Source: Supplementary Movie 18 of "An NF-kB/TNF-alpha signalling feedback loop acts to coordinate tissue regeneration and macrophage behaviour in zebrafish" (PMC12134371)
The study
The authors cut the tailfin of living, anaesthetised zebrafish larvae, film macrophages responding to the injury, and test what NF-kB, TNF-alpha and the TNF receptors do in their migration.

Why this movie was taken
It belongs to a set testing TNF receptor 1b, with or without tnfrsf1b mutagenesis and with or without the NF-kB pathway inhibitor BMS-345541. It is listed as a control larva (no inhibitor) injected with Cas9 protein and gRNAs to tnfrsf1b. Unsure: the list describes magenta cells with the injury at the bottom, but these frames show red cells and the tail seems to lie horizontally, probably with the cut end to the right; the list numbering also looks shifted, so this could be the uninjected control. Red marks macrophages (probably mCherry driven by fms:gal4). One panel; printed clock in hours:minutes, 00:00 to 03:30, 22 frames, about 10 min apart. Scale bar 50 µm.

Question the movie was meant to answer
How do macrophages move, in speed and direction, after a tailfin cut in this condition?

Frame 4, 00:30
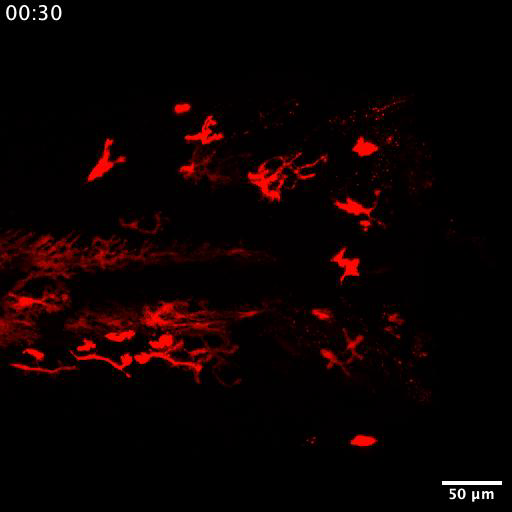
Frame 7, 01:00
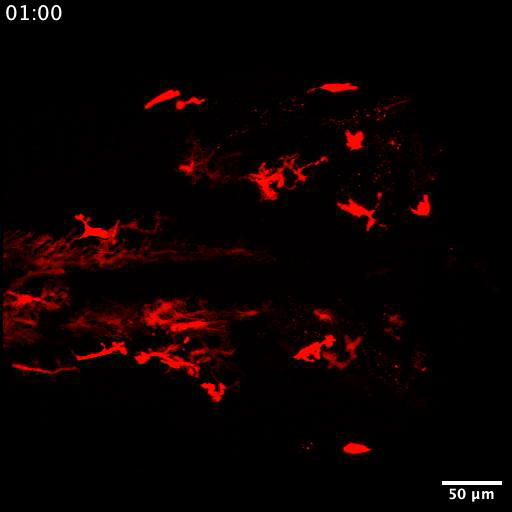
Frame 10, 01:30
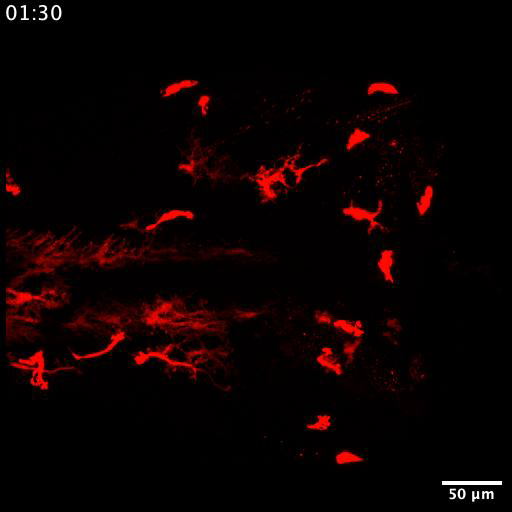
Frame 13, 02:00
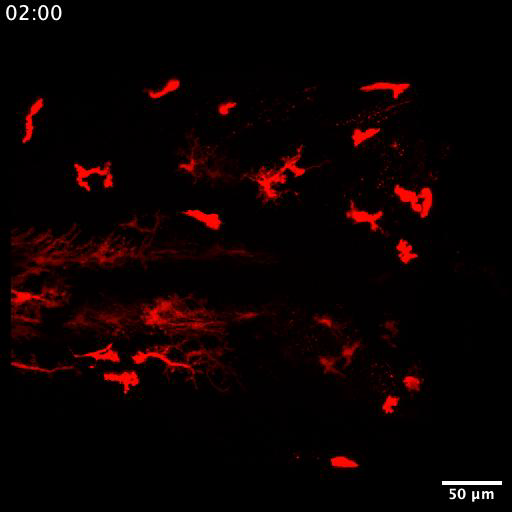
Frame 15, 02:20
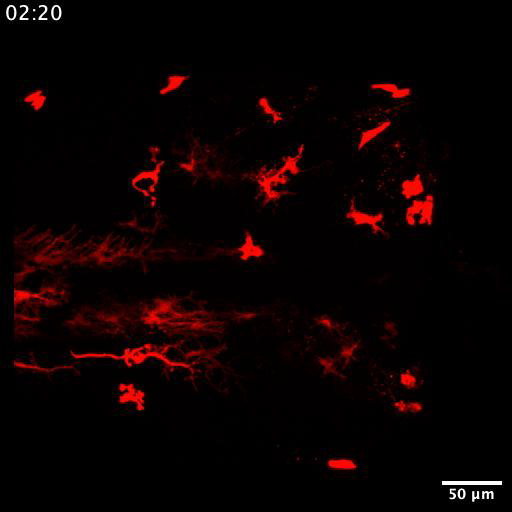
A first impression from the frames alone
Possible relay: a compact macrophage starts moving only after a newcomer touches it, and the newcomer stops. Frames: a small compact cell near the dorsal margin hardly moves for the first hour. A macrophage climbs to the margin, appears to touch it around 00:50-01:00, then stays there for the rest of the movie. The compact cell creeps cutward after about 01:10, speeds up after 02:00 and has travelled roughly 100 µm by 02:40, then halts near cells at the dorsal corner. A similar exchange occurs ventrally at 02:20-02:40, when one macrophage leaves the branched cell and its neighbour takes its place. Inference: contact or a short-range signal (TNF is one candidate) could mobilise one cell and arrest the other. There are only two events and coincidence is plausible.

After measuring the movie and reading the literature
Macrophage near-touch before departure is probably coincidence
In one cut fish fin a small immune cell left after another macrophage came very close, but it sped up only about 40 minutes after the two parted, and no other close approach we checked clearly sent a resting cell off, so a hand-over signal is not supported, though one event cannot rule it out.

What cannot be tested comes first. Proof of a relay needs many larvae at 1-2 min steps in 3D with shuffled contacts, and a TNF reporter. This movie has 22 frames at 10 min, a flat projection, and an uncertain genotype.

The first reader saw a resting macrophage at the dorsal fin margin depart after a newcomer reached it. The movements are real. The compact cell shifts 8.5 µm net in 70 min, creeps until about 02:00, covers most of its 104 µm run at 1.9 µm/min until 02:40, then halts. The newcomer arrives at about 4 µm/min and slows at the margin. Their sizes stay distinct, so a swap is unlikely.

The causal story is weak. The outlines come within 3-6 µm at 00:50-01:10 but never merge. The speed-up is best placed at 01:50, about 40 min after they parted. Against my reading, a slow creep does begin at separation, which mild repulsion could explain; the cell had, however, already drifted 10 µm the other way before the newcomer came.

The arrest has a plainer reading. Three cells slow or halt near the dorsal margin or corner, one of them over 130 µm from the compact cell. That margins hold cells is inference. Only 1 of 7 automatic stops had a close neighbour, against 16% of all detections.

The second, ventral event fails as a match: the branched cell never leaves, and the cell that 'takes the place' moves on another 84 µm.

Elsewhere the pattern does not clearly repeat (0 of 5 movies). In file 13 a touched resting cell stays. Across four injured movies, 2 of 17 approaches were scored as departures over 20 µm, against 16 of 266 isolated windows; by hand both were tracking errors, leaving 0 of 17. Against that, a looser cut-off gives 5 of 15 against 28 of 266; these are the reported cell itself, the same two errors and two ambiguous crowded cases. Isolated resting tracks also depart, 11 of 44 by automatic tracking. The tracker is rough and missed the contact in file 13, so a small effect is not excluded.

The source paper's examined text, figures and supplement report speed and directionality, not contacts. The nearest known result, fly macrophage repulsion, is quick and was not seen against static cells.

I conclude that the single dorsal sequence is real motion, and the relay reading is probably coincidence (about 75%), with mild repulsion as the main rival.

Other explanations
(a) Contact repulsion, about 15%. For: the compact cell creeps away from the newcomer at once. Against: no touch seen; the fast phase is far too late; the newcomer does not recoil far; fly hemocyte repulsion was not observed against the lamella of a static cell. (b) Relay by contact or short-range signal such as TNF, about 5%. For: order in time in 1 event. Against: 40 min lag; an earlier passer-by at 14-18 µm (frames 1-4) did not send it cutward, although that is a wider gap than the newcomer's 3-6 µm; the ventral newcomer does not stop; 0 of 17 other or scored approaches gave a verified 20 µm departure. No TNF readout. (c) Identity swap, about 2%: sizes distinct, 10 min sampling cannot exclude it. (d) Newcomer takes over a vacated spot, about 2%: it arrives about an hour before the compact cell runs. (e) Drift or display artefact, about 1%: 104 µm far exceeds residual shifts.

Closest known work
Nearest: PMC4398973 (passages read), Drosophila hemocytes repel after lamella-lamella collision. Same: contact alters macrophage motion. Differs: quick, mutual, and not observed against static cells. PMC8321020 (passages read): scoring of macrophage direction change after contact in fly embryos, the kind of test this claim needs. PMC6413720 (passages read): peripheral and CHT macrophages of zebrafish tails differ in speed before and after amputation; fits uneven recruitment without contact. PMC7604347, PMC7917198 (titles and openings only): zebrafish leukocyte wound migration. Six searches returned no macrophage hand-over at a fin wound. What is left as new: only one delayed departure after a near approach, which is not a finding by itself.

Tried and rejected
Identity swap. Drift. Merged outlines as evidence of touch: the pair never merges at thresholds 60, 100 or 130. Pooled departures after approach: the 2 flagged are errors on hand check, track 19 jumping between fragments of a fixed branched cell and track 20 passing from a fixed branched cell to the cell crossing it. The tracker also missed the visible contact in file 13, so its zero counts are weak. Stops: in the main movie 1 of 7 automatic stops had a neighbour within 7 µm, against 16% of all detections, no sign that neighbours arrest cells. Figure matching for this movie failed.

